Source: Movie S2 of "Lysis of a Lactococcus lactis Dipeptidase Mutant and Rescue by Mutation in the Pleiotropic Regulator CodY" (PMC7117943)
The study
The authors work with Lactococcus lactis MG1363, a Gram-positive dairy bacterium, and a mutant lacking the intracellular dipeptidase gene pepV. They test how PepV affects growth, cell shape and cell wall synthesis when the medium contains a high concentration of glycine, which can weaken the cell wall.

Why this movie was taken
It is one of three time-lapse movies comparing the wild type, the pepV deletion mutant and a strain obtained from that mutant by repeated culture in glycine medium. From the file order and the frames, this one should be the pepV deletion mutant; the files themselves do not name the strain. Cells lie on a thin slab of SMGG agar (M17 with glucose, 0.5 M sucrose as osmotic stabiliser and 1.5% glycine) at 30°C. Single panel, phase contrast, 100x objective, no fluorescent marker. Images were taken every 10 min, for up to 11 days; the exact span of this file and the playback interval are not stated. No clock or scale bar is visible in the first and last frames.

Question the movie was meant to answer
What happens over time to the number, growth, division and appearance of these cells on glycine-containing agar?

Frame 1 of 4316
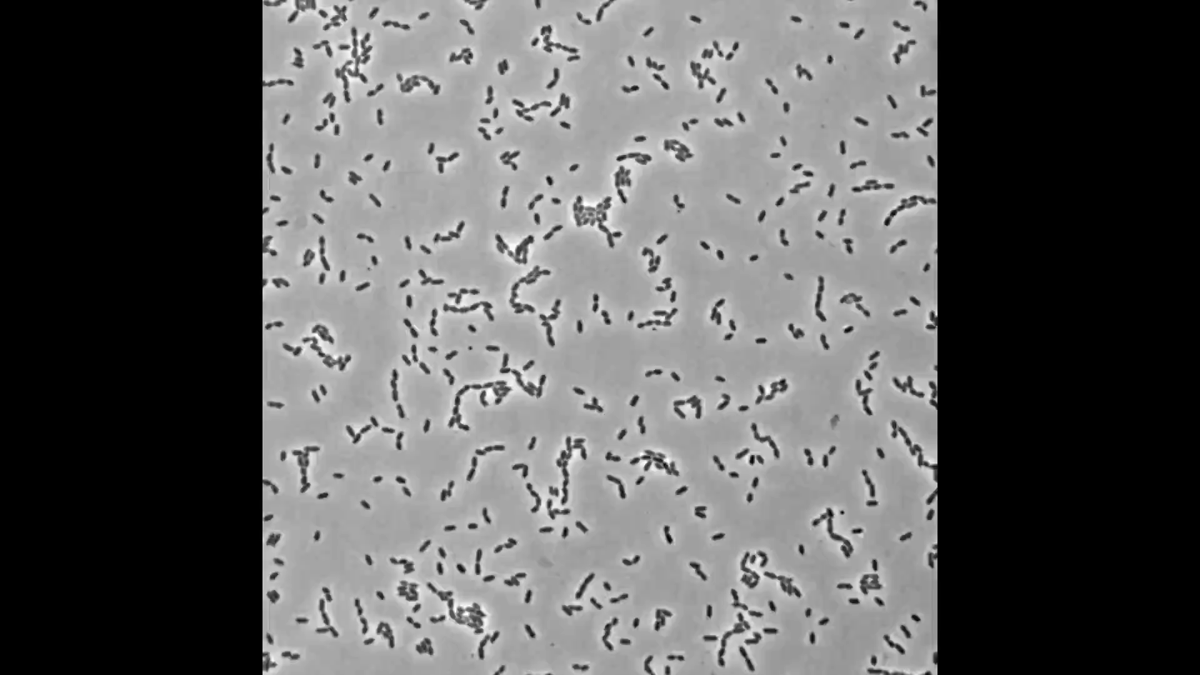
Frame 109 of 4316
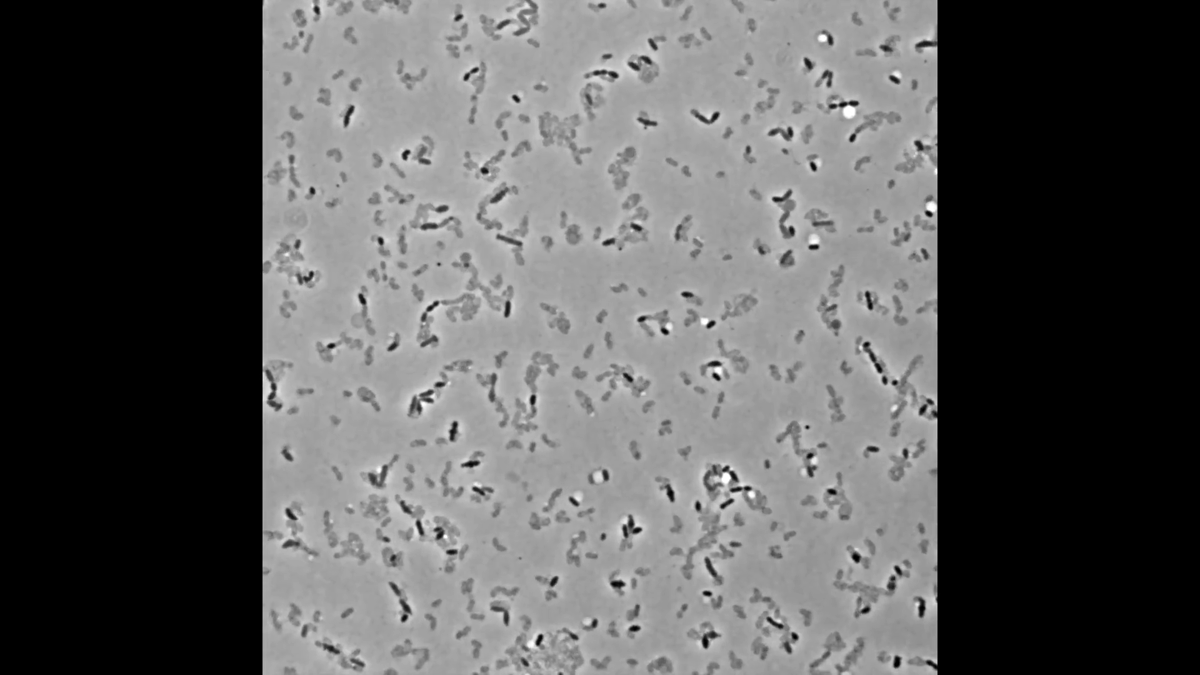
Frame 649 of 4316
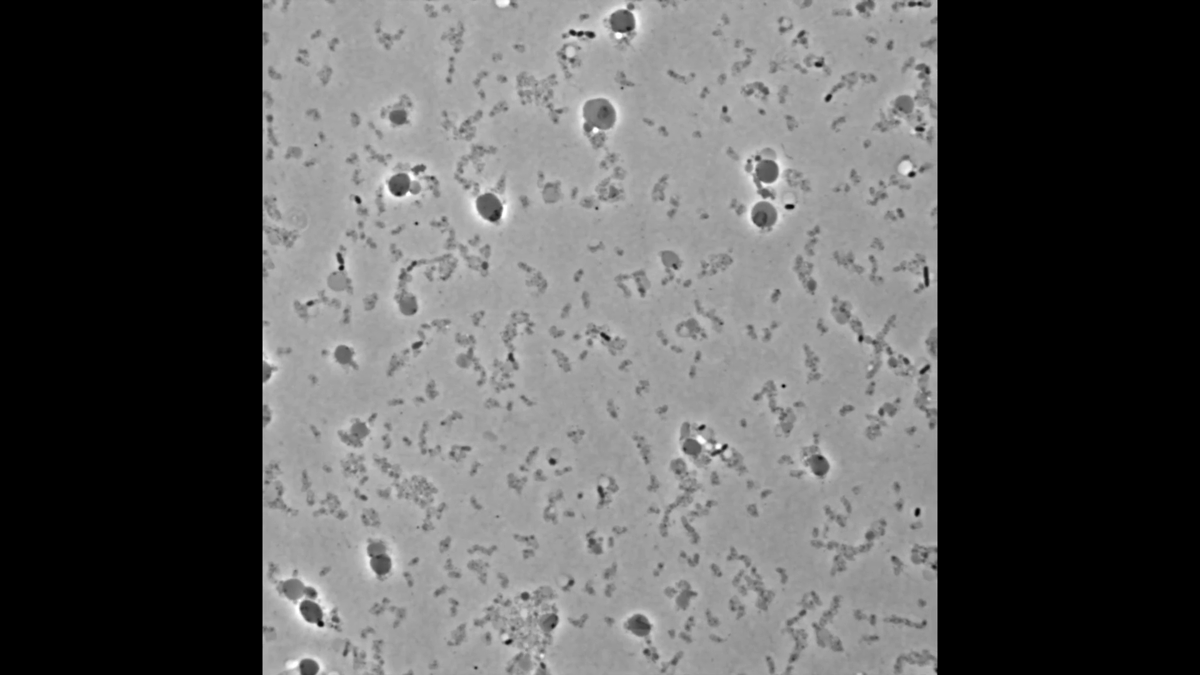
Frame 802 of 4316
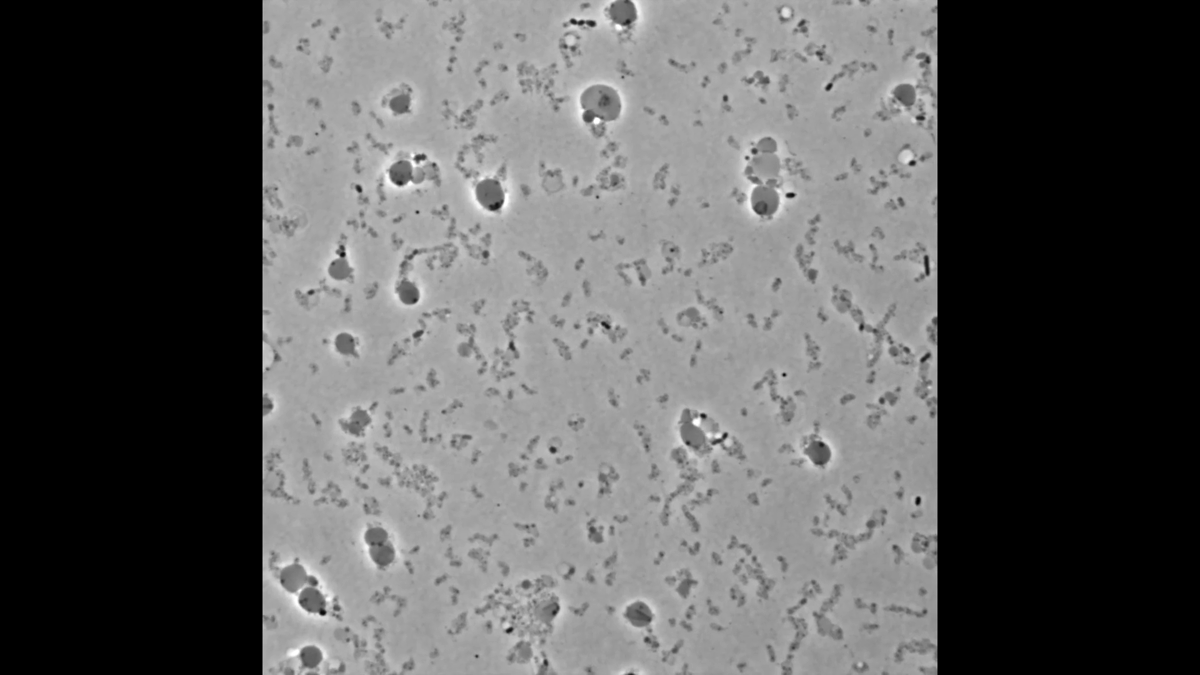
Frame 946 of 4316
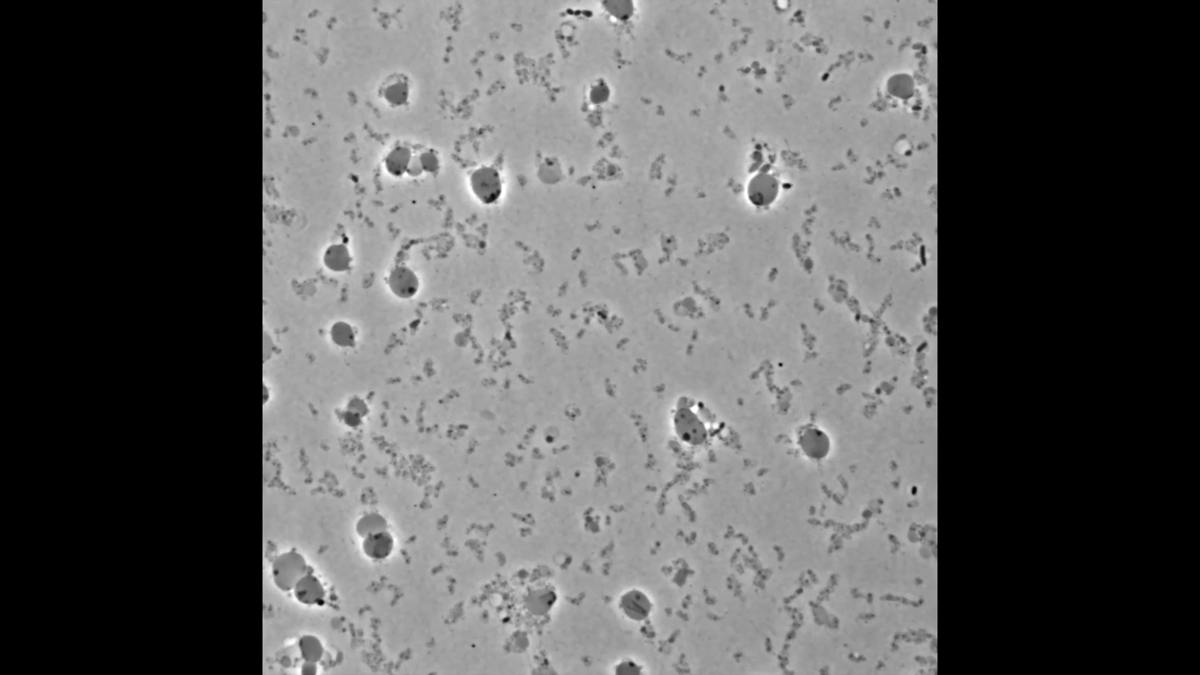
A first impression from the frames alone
Phase-bright sacs gain density while the dark cells attached to them shrink or disappear, as if cytoplasm moves from cell to sac. Seen: both sacs are optically thin at first (bright around 247-370) and turn grey, then dense (616-946). Over the same period the dark ovoids joined to the first sac dwindle to a small dark dot, and the dark cells in the second chain fade. Established: wall-deficient bacteria can extrude through a local wall breach. Inference: the parent may first push out a watery, membrane-bound bleb and later drain cytoplasm into it through a persistent neck, so the sac need not refill by synthesis alone. This would be a slow, two-stage escape rather than one extrusion event, and it differs from the synthesis reading in the notes.

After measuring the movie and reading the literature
Watery sacs darken mostly without draining neighbour cells
In a dipeptidase mutant of a dairy bacterium on glycine agar, four watery sacs that were measured slowly turned dense, and in none did touching dark cells lose enough signal during the main gain to account for it, although other sacs seem to receive a neighbour's contents in one sudden step.

The tests that would settle this, an open neck, living sacs and true dry mass, cannot be run on an unlabelled phase movie. What can be tested is timing.

The first reader saw pale sacs turn dense beside dwindling dark cells and proposed a slow drain from cell to sac. The sacs do turn dense. Both go from brighter to darker than the agar while the background stays constant.

The drain fails where it can be tested cleanly. Sac 1 starts as a bleb on a middle cell that becomes a ghost by about frame 89. It fills over about 12 hours, during which the touching dark pair loses 2% of its signal. The pair loses more only afterwards, as its upper cell breaks up beside a small pale body of its own, and the sac then gains about eight times as much. I measured four gradually darkening sacs (1, 2, 5, 22). In none does a neighbour's loss match the main gain. Only sac 1 is a clean test: sac 2 overlaps its parent, and sac 22 has no compact dark cell.

Some measurements speak for a part-contribution. The ball beside sac 5 drops in peak darkness from 126 to 78 just as that sac loses its brightness. A dark arc vanishes into sac 2. Sac 2's parent fades early, in the bright stage.

Both sacs whose radius I measured shrink while losing brightness. Sac 1 then enlarges while still darkening. Contraction followed by gain of its own material is the best reading for these four sacs. Contraction and growth are seen; synthesis, uptake and viability are untested.

A sudden transfer remains possible elsewhere. At 6 of 20 bright spots measured, the centre turns dark within one or two kept frames while a neighbour loses its signal. Three then stay static and two fade, but sac 25 enlarges and darkens. That one case keeps part of the first reader's idea alive, as a single step and not a slow drain. Joint lysis cannot be excluded.

The slow course was seen in 0 of 2 other movies, by eye in sampled frames; the wild type has some bright bodies.

The paper prints this field in Fig. 5C and calls it ballooning, probably fused membrane after lysis. The supplement gives only growth curves, a heat map and the movie legend. The nearest opened work is L-form escape by bleb and cytosol filling. What is left is the long watery stage and the later density gain without a matching donor. A cytoplasmic reporter and quantitative phase imaging would decide.

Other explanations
1. Slow drain through a neck as the main source: about 5% for sac 1, 15-20% as a part-contribution in sacs 2 and 5. For: sac 5 ball peak 126 to 78 as brightness is lost; arc vanishing into sac 2. Against: the later gains exceed neighbour losses by roughly 8 to 1 (sac 1, 777-945), 10 to 1 (sac 2) and 20 to 1 (sac 5), within the limits of phase contrast.
2. Contraction alone: about 20% for sac 1 up to frame 777, under 10% for its whole course, since it then grows while darkening.
3. One-step discharge of a dark cell into its sac, or joint lysis: not the cause in sac 1. It fits 6 of 20 bright spots measured at fixed positions (4, 10, 12, 19, 25, 28): the centre goes from bright to dark within 1-2 kept frames while neighbour dark signal falls (3861 to 2708; 5800 to 453; 4438 to 167; 4035 to 0; 4018 to 615; 3669 to 1495). Spots 4, 12 and 28 then stay static, 10 and 19 fade, but sac 25 enlarges and darkens over 345-705. So the idea that a sac can take over a neighbour's contents and then grow keeps 1 candidate, as a sudden event. Discharge and joint lysis cannot be separated here.
4. Focus or display change: under 3%.
5. Authors' reading, fused membrane after lysis: about 20% for how sacs arise; it does not explain density beyond the medium.

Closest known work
Nearest opened: PMC9981463 (passages). L-form escape in Listeria and Enterococcus: small membrane bleb through a wall puncture, then turgor-driven filling with cytosol, then scission. Same: bleb first, filling second. Left as new: a phase-bright stage of many hours, contraction, then density gain not matched by neighbours.
PMC7264237 (opened, passages): Enterococcus faecalis protoplasts enlarge over days with growing vacuoles. Differs: vacuoles lie inside cytoplasm; no darkening described.
PMC5847170 (opened, passages): L-form emergence in Gram-positives; no watery stage in passages read.
PMC8372035 (opened, passages): E. coli bulging and lysis on minute scales.
PMC3368840 (abstract only): Listeria L-form vesicles incorporate some cytoplasm.
PMC7117943 (opened): source; shows the balloons, different explanation.

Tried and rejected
My earlier idea that sacs hit by one-step discharge stay inert is withdrawn: sac 25 grows afterwards. Net window signal as a mass balance is rejected: it stays near constant in spots 12, 24 and 28 but rises by about 2000 at spots 3, 4 and 9, and phase contrast suppresses net signal. Threshold choice (8, 12, 20) does not change the sac 1 gain. Slower or mixed cases among the 20 spots, not counted as steps: 11, 14, 24, 26 all lose neighbour dark signal (1017 to 0; 1673 to 243; 4829 to 3770; 3836 to 0) and are not clean evidence either way; the sudden change at spot 14 (frame 833) is a dark ball appearing at the fixed position. Spot 8 keeps its dark cell and never darkens. An unrelated cell fades 33% over 105-945, so slow fading is unspecific. The late darkening of large sacs looks like collapse and was not used. The 10 literature searches found no bright-to-dark refilling sac in bacteria; absence in a limited search.

